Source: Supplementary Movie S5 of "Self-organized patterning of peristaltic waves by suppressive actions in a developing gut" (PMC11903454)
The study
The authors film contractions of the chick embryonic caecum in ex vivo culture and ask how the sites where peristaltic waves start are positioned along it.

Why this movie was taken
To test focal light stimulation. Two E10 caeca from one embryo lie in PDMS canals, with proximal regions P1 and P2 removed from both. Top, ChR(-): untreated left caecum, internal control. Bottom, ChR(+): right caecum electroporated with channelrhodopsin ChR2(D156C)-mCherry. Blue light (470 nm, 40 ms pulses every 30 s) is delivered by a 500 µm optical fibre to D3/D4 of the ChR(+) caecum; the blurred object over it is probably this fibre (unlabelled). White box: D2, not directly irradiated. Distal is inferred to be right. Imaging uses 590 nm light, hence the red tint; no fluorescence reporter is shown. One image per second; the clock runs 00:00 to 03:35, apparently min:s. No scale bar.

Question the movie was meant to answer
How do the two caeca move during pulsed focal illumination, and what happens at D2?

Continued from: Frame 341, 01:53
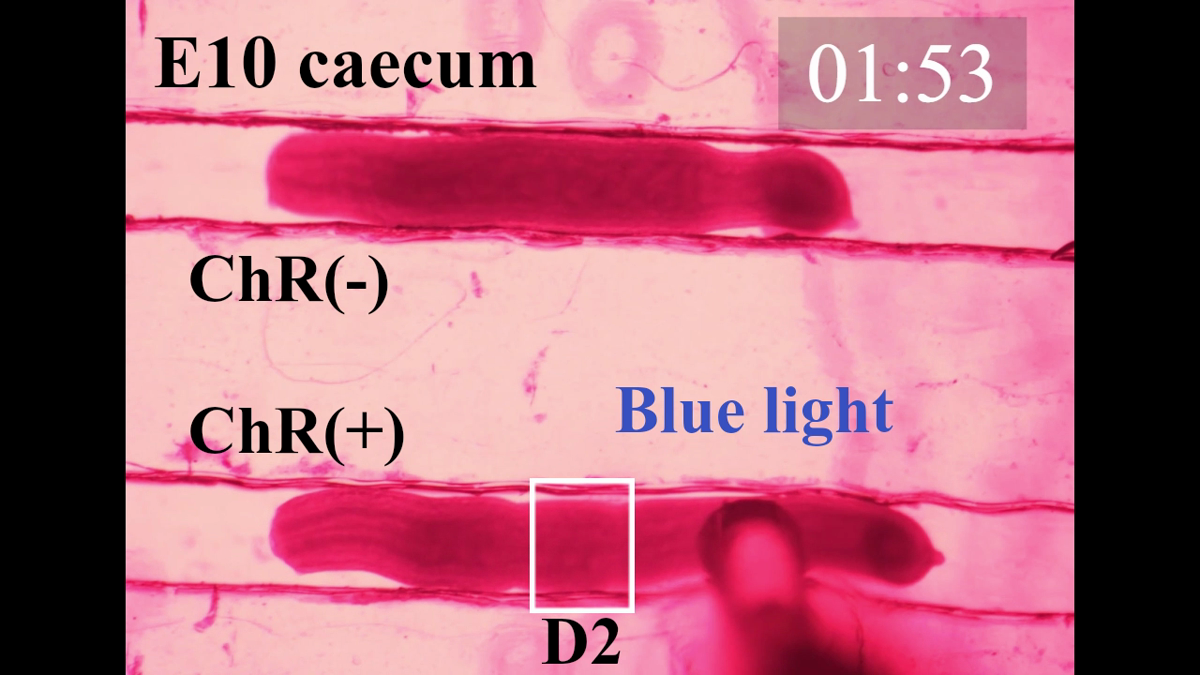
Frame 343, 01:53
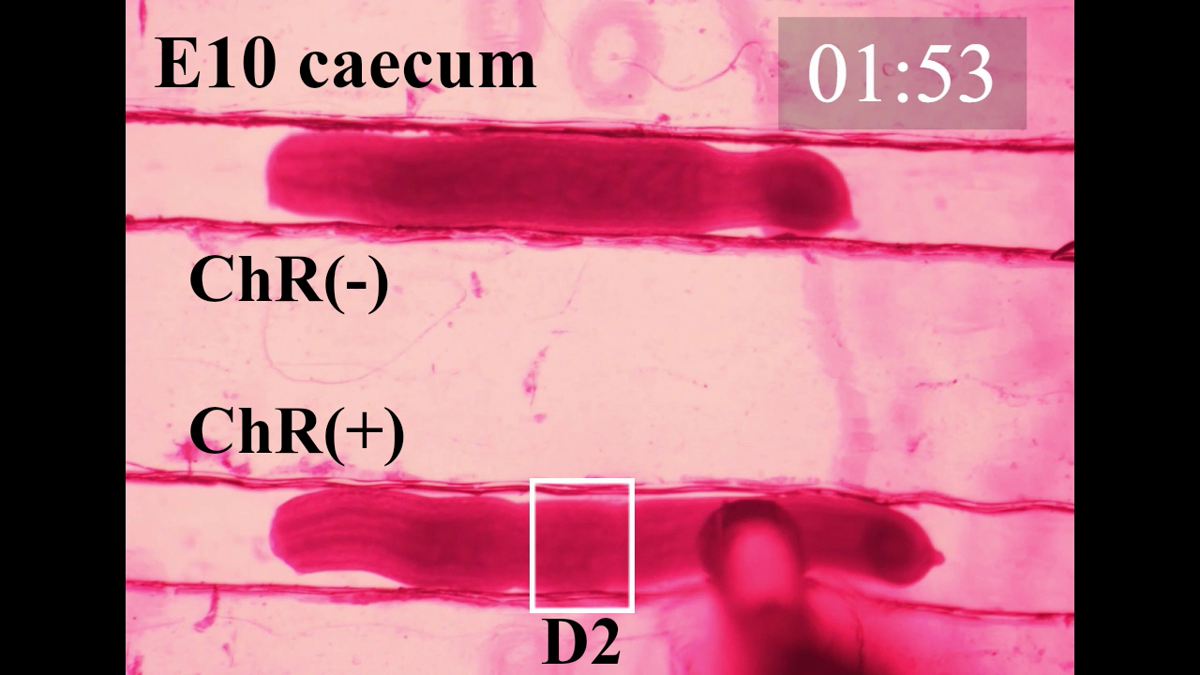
Neither caecum visibly changes here. The pulse label disappears while the clock stays at 01:53, so this marks the end of an annotation and not a change in the muscle.

The tissue is therefore still about 4 s past the fourth pulse. The stretch beside the fibre remains relaxed, although the lit cells may already be depolarised, since ChR2(D156C) closes slowly; without a voltage or calcium reporter, that stage would be invisible. The hollow along one side near the cut proximal end has been there since the start, so it is mostly resting shape, and only its extra depth reflects the recent wave.

The control keeps its contracted ring just proximal to the distal tip. The two caeca are thus in different phases of their cycles, as expected if each sets its own timing. The forecast of a contraction beside the fibre at about 02:02–02:04 is still untested.

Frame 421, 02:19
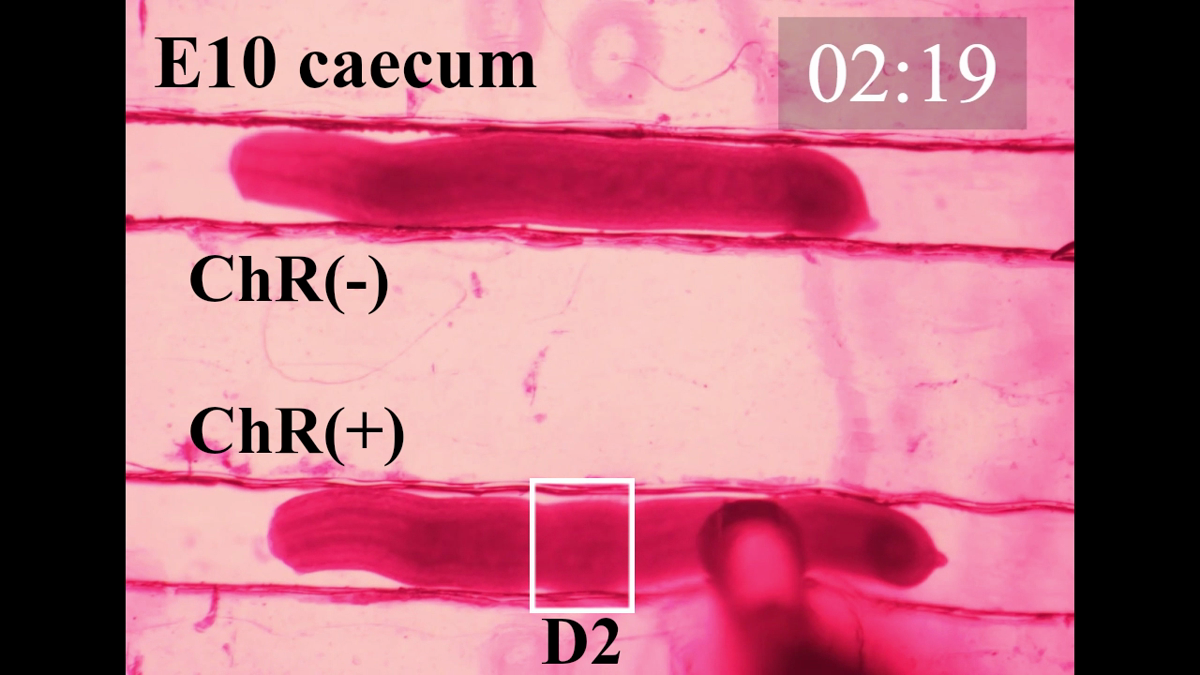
The control caecum's spontaneous wave now sweeps almost its whole length as each muscle ring contracts, recruits coupled neighbours and relaxes. The pale, narrowed front moves from just behind the tip at 01:53 to the proximal third by 02:11 and the cut end by 02:19, while the distal wall widens and darkens again. Tissue ahead of the front stays darker, probably bunched up or filled with displaced fluid. As the wave arrives, the cut end pushes outward, consistent with circular squeezing lengthening the tube.

In the ChR(+) caecum the stretch beside the fibre contracts from about 02:05, some 15 s after the fourth pulse. The mid-D2 pinch at about 02:06–02:08 belongs to the wave that began there near 01:34 and moves more slowly through D2 than the control's front. The wave before it reaches the cut end at about 02:13–02:16 and pushes it outward again, while the wall distal to the fibre narrows briefly.

Each contraction beside the fibre has followed a pulse by about 13–15 s, against one clear wave in the control. This favours light pacing, though the two caeca could differ in intrinsic rhythm.

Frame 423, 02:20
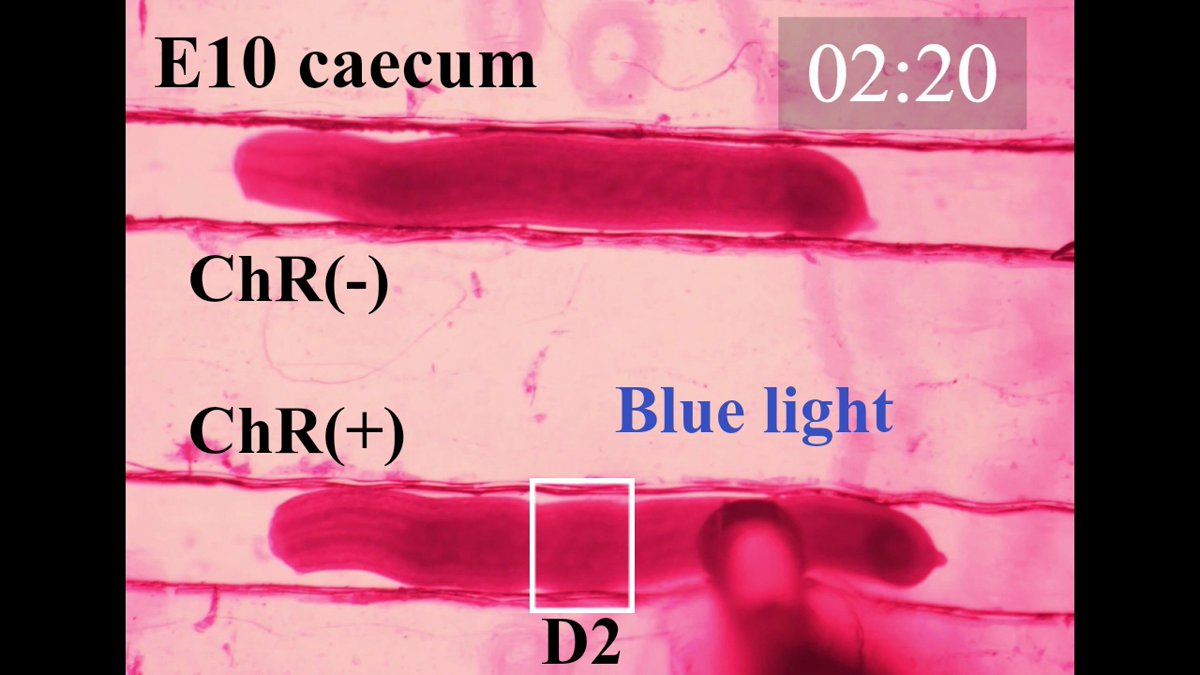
The ChR(+) caecum receives its fifth marked pulse at 02:20, about 31 s after the fourth, with the stretch beside the fibre relaxed and no response yet. D2 is wide in its middle. One wave is passing out at its proximal border, and the next, which began beside the fibre at about 02:05, is reaching its distal border. The flash again arrives while earlier waves are still travelling farther proximally.

The control's cut end draws back slightly, although the wall behind it remains narrow and pale. Its spontaneous wave has run out of tissue, so the end is probably starting to recoil as the last muscle rings lose force. The distal wall stays wide and dark, with no second wave starting at the tip.

Contractions beside the fibre began about 13, 13, 13–14 and 15 s after the four earlier pulses. Another at roughly 02:33–02:35 would support locking, whereas a steadily lengthening delay would suggest a slightly slower spontaneous rhythm drifting past the pulses.

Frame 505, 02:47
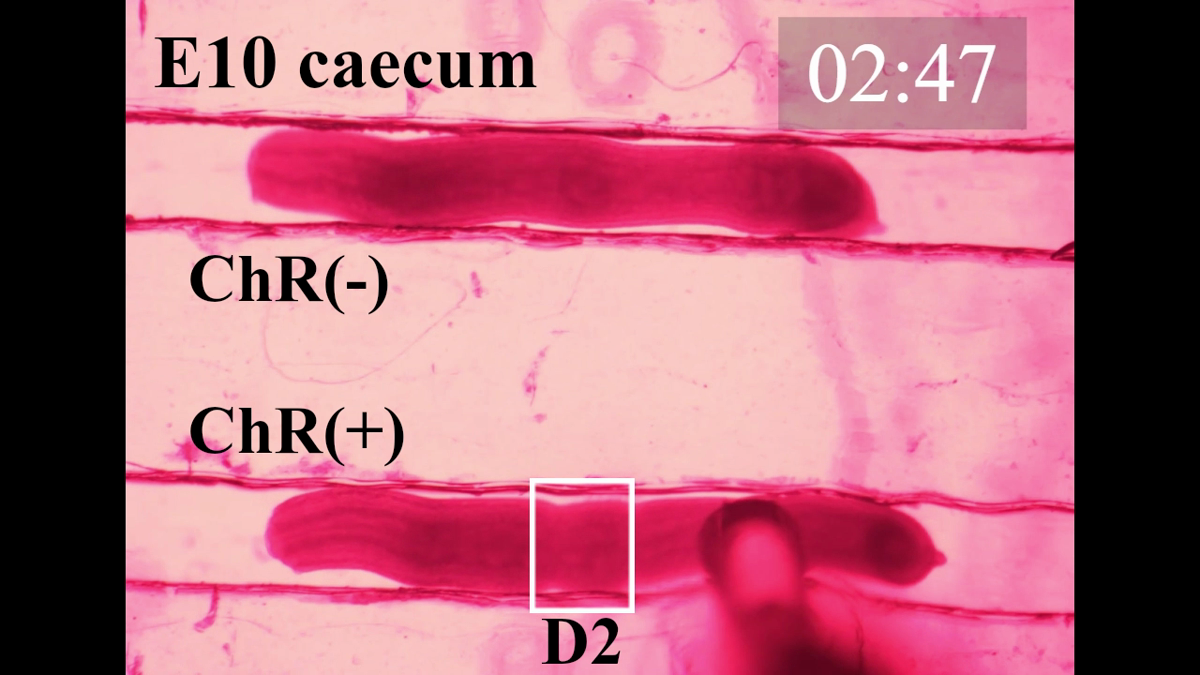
The control caecum starts two new spontaneous waves, which run into each other. Its cut end draws back until about 02:27, then pushes outward as the proximal wall narrows again, and from about 02:28 that contraction travels distally. At about 02:33 a second ring narrows near mid-length and spreads both ways. The two facing fronts squeeze a darker, uncontracted bulge between them, meet there at about 02:40 and stop, while the other limb of the mid-length wave continues toward the tip. Opposing waves in embryonic chick gut are known to annihilate (PMC5319669), probably because each meets refractory muscle. Pacemaker sites are therefore not fixed.

In the ChR(+) caecum the stretch beside the fibre contracts from about 02:35, about 15 s after the pulse and close to my forecast. The wave that began there near 02:05 pinches mid-D2 at about 02:38–02:40 and lies in D2's proximal half by 02:47. The one before it reaches the cut end near 02:43. This regularity beside the control's shifting origins favours light pacing, although differing intrinsic rhythms remain possible.

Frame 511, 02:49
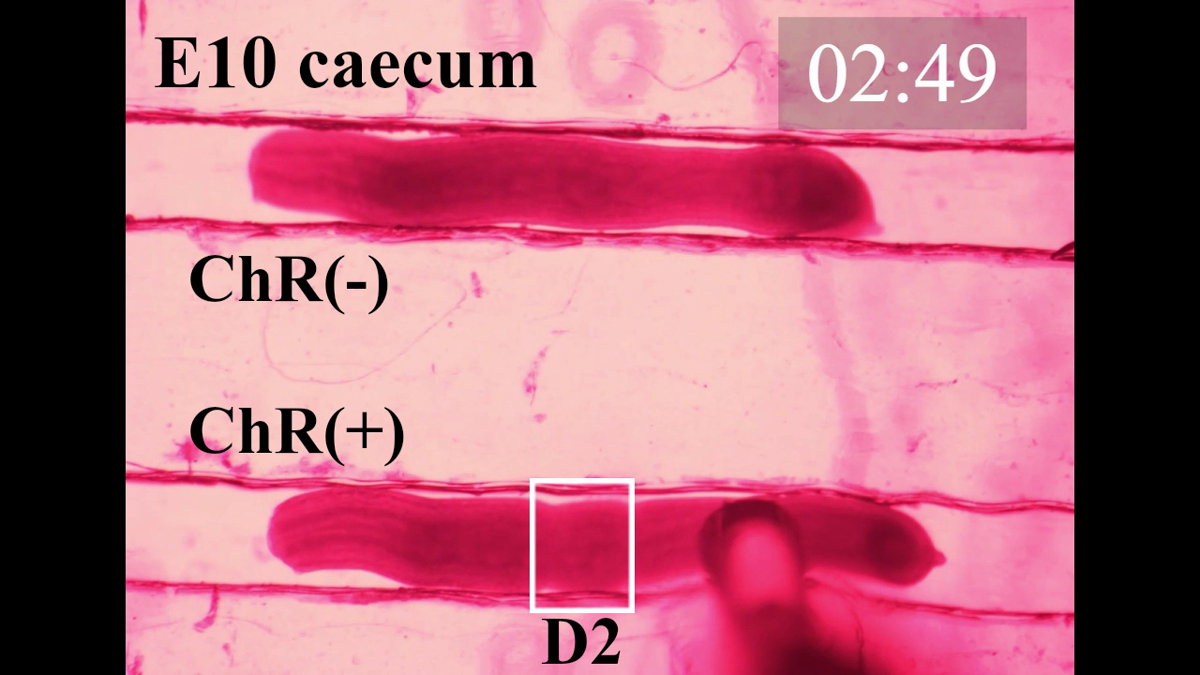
The control's mid-length wave is still moving toward the blind tip as its trailing muscle relaxes. Between 02:47 and 02:49 the proximal part of the narrowed stretch widens toward the canal wall, leaving the tightest constriction closer to the tip, while tissue just beyond it stays dark, probably from bunched wall or displaced contents. Muscle distal to the ring has had time to recover since the first wave swept it, so it can be recruited now. The control's first wave ran the other way along this same stretch, so its wall can conduct in both directions, and direction is probably set by where a wave starts.

The ChR(+) caecum is between contractions beside the fibre, but a wave is still crossing D2: the shallow dent in its proximal half continues toward the proximal border. The cut end draws back slightly, probably as the previous wave loses force there. No sixth pulse is marked yet. If the roughly 30 s schedule holds, the next flash will again find the stretch beside the fibre relaxed.

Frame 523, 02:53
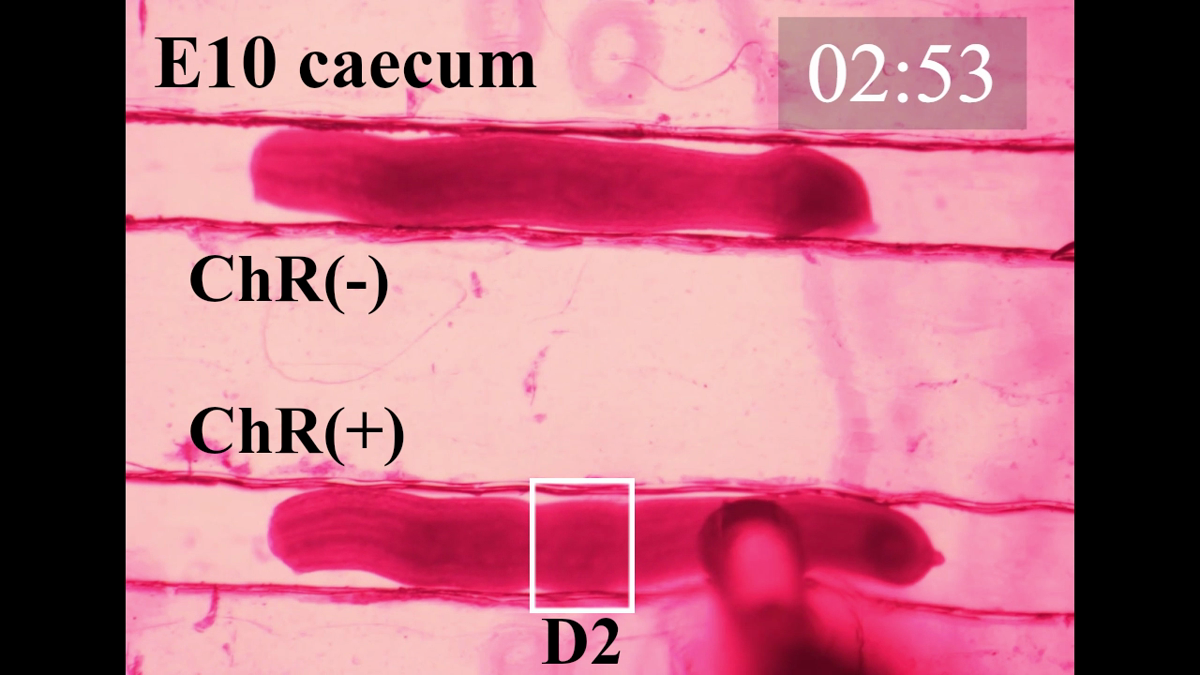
The control's mid-length wave is closing in on its blind tip. Between 02:49 and 02:53 the narrowed ring settles just behind the tip, as muscle ahead of it is recruited and the mid-length wall behind it relaxes and widens. The tip becomes a smaller, darker cap, probably because wall and any luminal contents are being squeezed into a closed end. The tip hardly advances, so this weak squeeze mostly compacts the tissue. The wave should die out there, with no unexcited muscle left beyond it.

The ChR(+) caecum receives its sixth marked pulse at about 02:50, again on the roughly 30 s schedule. The shallow dent in D2's proximal half reaches the proximal border by 02:53, so that wave is passing out of D2, while the one that began beside the fibre at about 02:35 reaches the distal border. Both were launched before this flash. As after earlier pulses, no contraction starts beside the fibre within 3 s. If locking holds, one should begin there at about 03:03–03:05.

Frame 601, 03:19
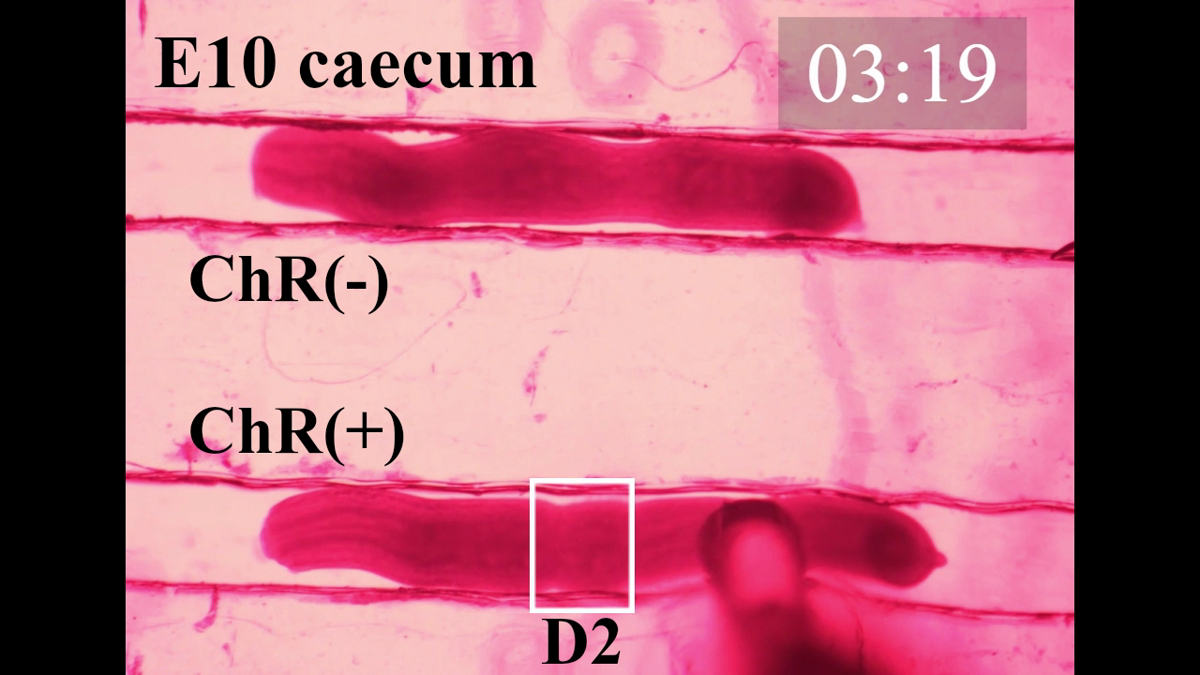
The control caecum starts another spontaneous wave, this time with clear two-way spread. After the previous wave dies out at the blind tip, one ring of muscle narrows near mid-length from about 03:02 and broadens by 03:11. By 03:15 to 03:19 it has split into two constrictions moving apart, with a darker, relaxed bulge between them. The first cells recover while coupled neighbours on both sides are recruited, and refractory muscle behind each front probably stops it turning back.

In the ChR(+) caecum the stretch beside the fibre contracts from about 03:06, some 15 s after the sixth pulse and close to my forecast. The wave that began there near 02:35 pinches mid-D2 at about 03:06–03:11 and moves proximally. An earlier one reaches the cut end at about 03:16 and pushes it outward, as the wall distal to the fibre narrows briefly.

One earlier argument now looks weaker: the control's last two mid-length waves began about 30 s apart, close to the ChR(+) period. An unstimulated caecum can therefore approach the pulse period, so locking is consistent but not conclusive.

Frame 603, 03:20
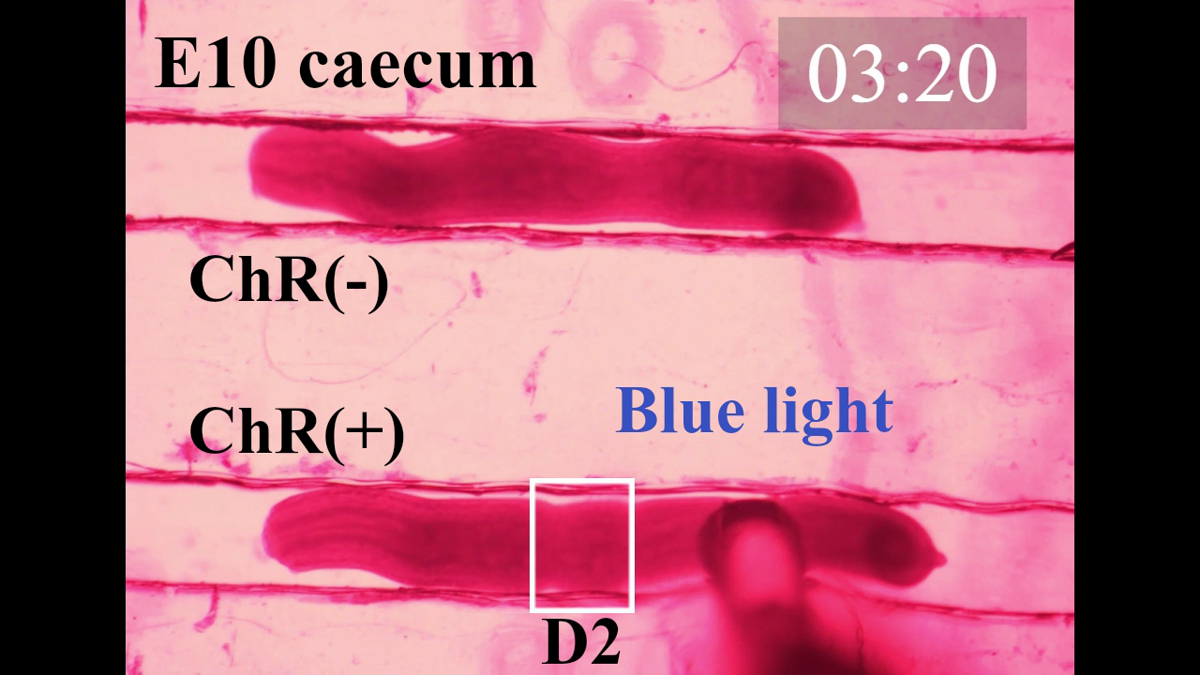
The ChR(+) caecum receives its seventh marked pulse at 03:20, about 30 s after the sixth, and one second is too short for the muscle to answer visibly. D2 is wide, with a shallow dent toward its proximal border that was already there at 03:19; this is the wave that began beside the fibre near 02:35, now leaving D2. The cut end draws back very slightly as an earlier wave loses force. Once again the flash finds the stretch beside the fibre relaxed.

The control's two fronts were moving apart before this flash, so they are spontaneous. Its proximal ring keeps its grip while the cut end edges outward, as expected if circular squeezing lengthens that end. The distal front barely changes.

If the earlier delays of about 13–15 s hold, the stretch beside the fibre should contract at roughly 03:33–03:35. The recording stops at 03:35, so only the start of a response could be seen.

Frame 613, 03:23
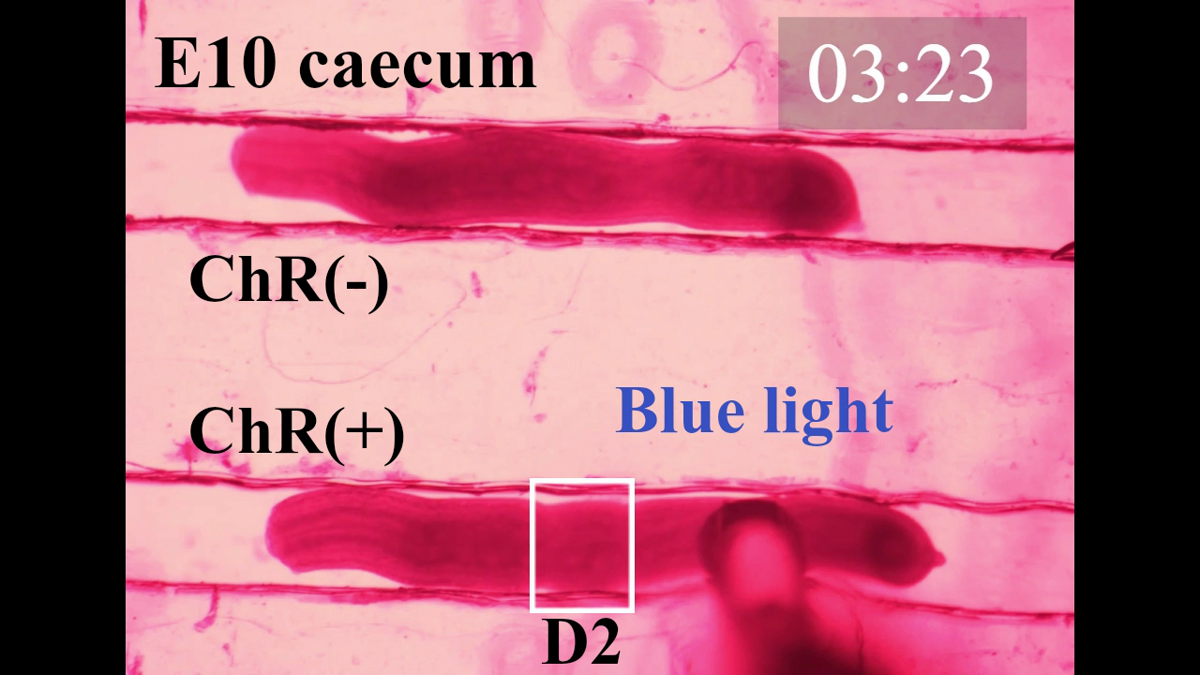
The control's proximal front reaches the cut end and drives it outward. Between 03:20 and 03:22 the last stretch of wall narrows and pales while the cut end advances quickly, then slows by 03:23, as though the final muscle rings are near peak shortening. Circular squeezing of a tube with roughly constant tissue volume would lengthen it this way. Just behind the front, the dent in the wall becomes shallower and the wall widens back toward the canal, so relaxation follows closely.

The distal constriction only creeps toward the tip and deepens slightly, so the two halves of this wave are unequal. The distal muscle may still be recovering from the previous wave, which reached the tip region less than 30 s ago.

The ChR(+) caecum shows no new contraction beside the fibre about 3 s after its seventh pulse. Its cut end draws back slightly as an earlier wave fades there, the same early quiet seen after earlier pulses.

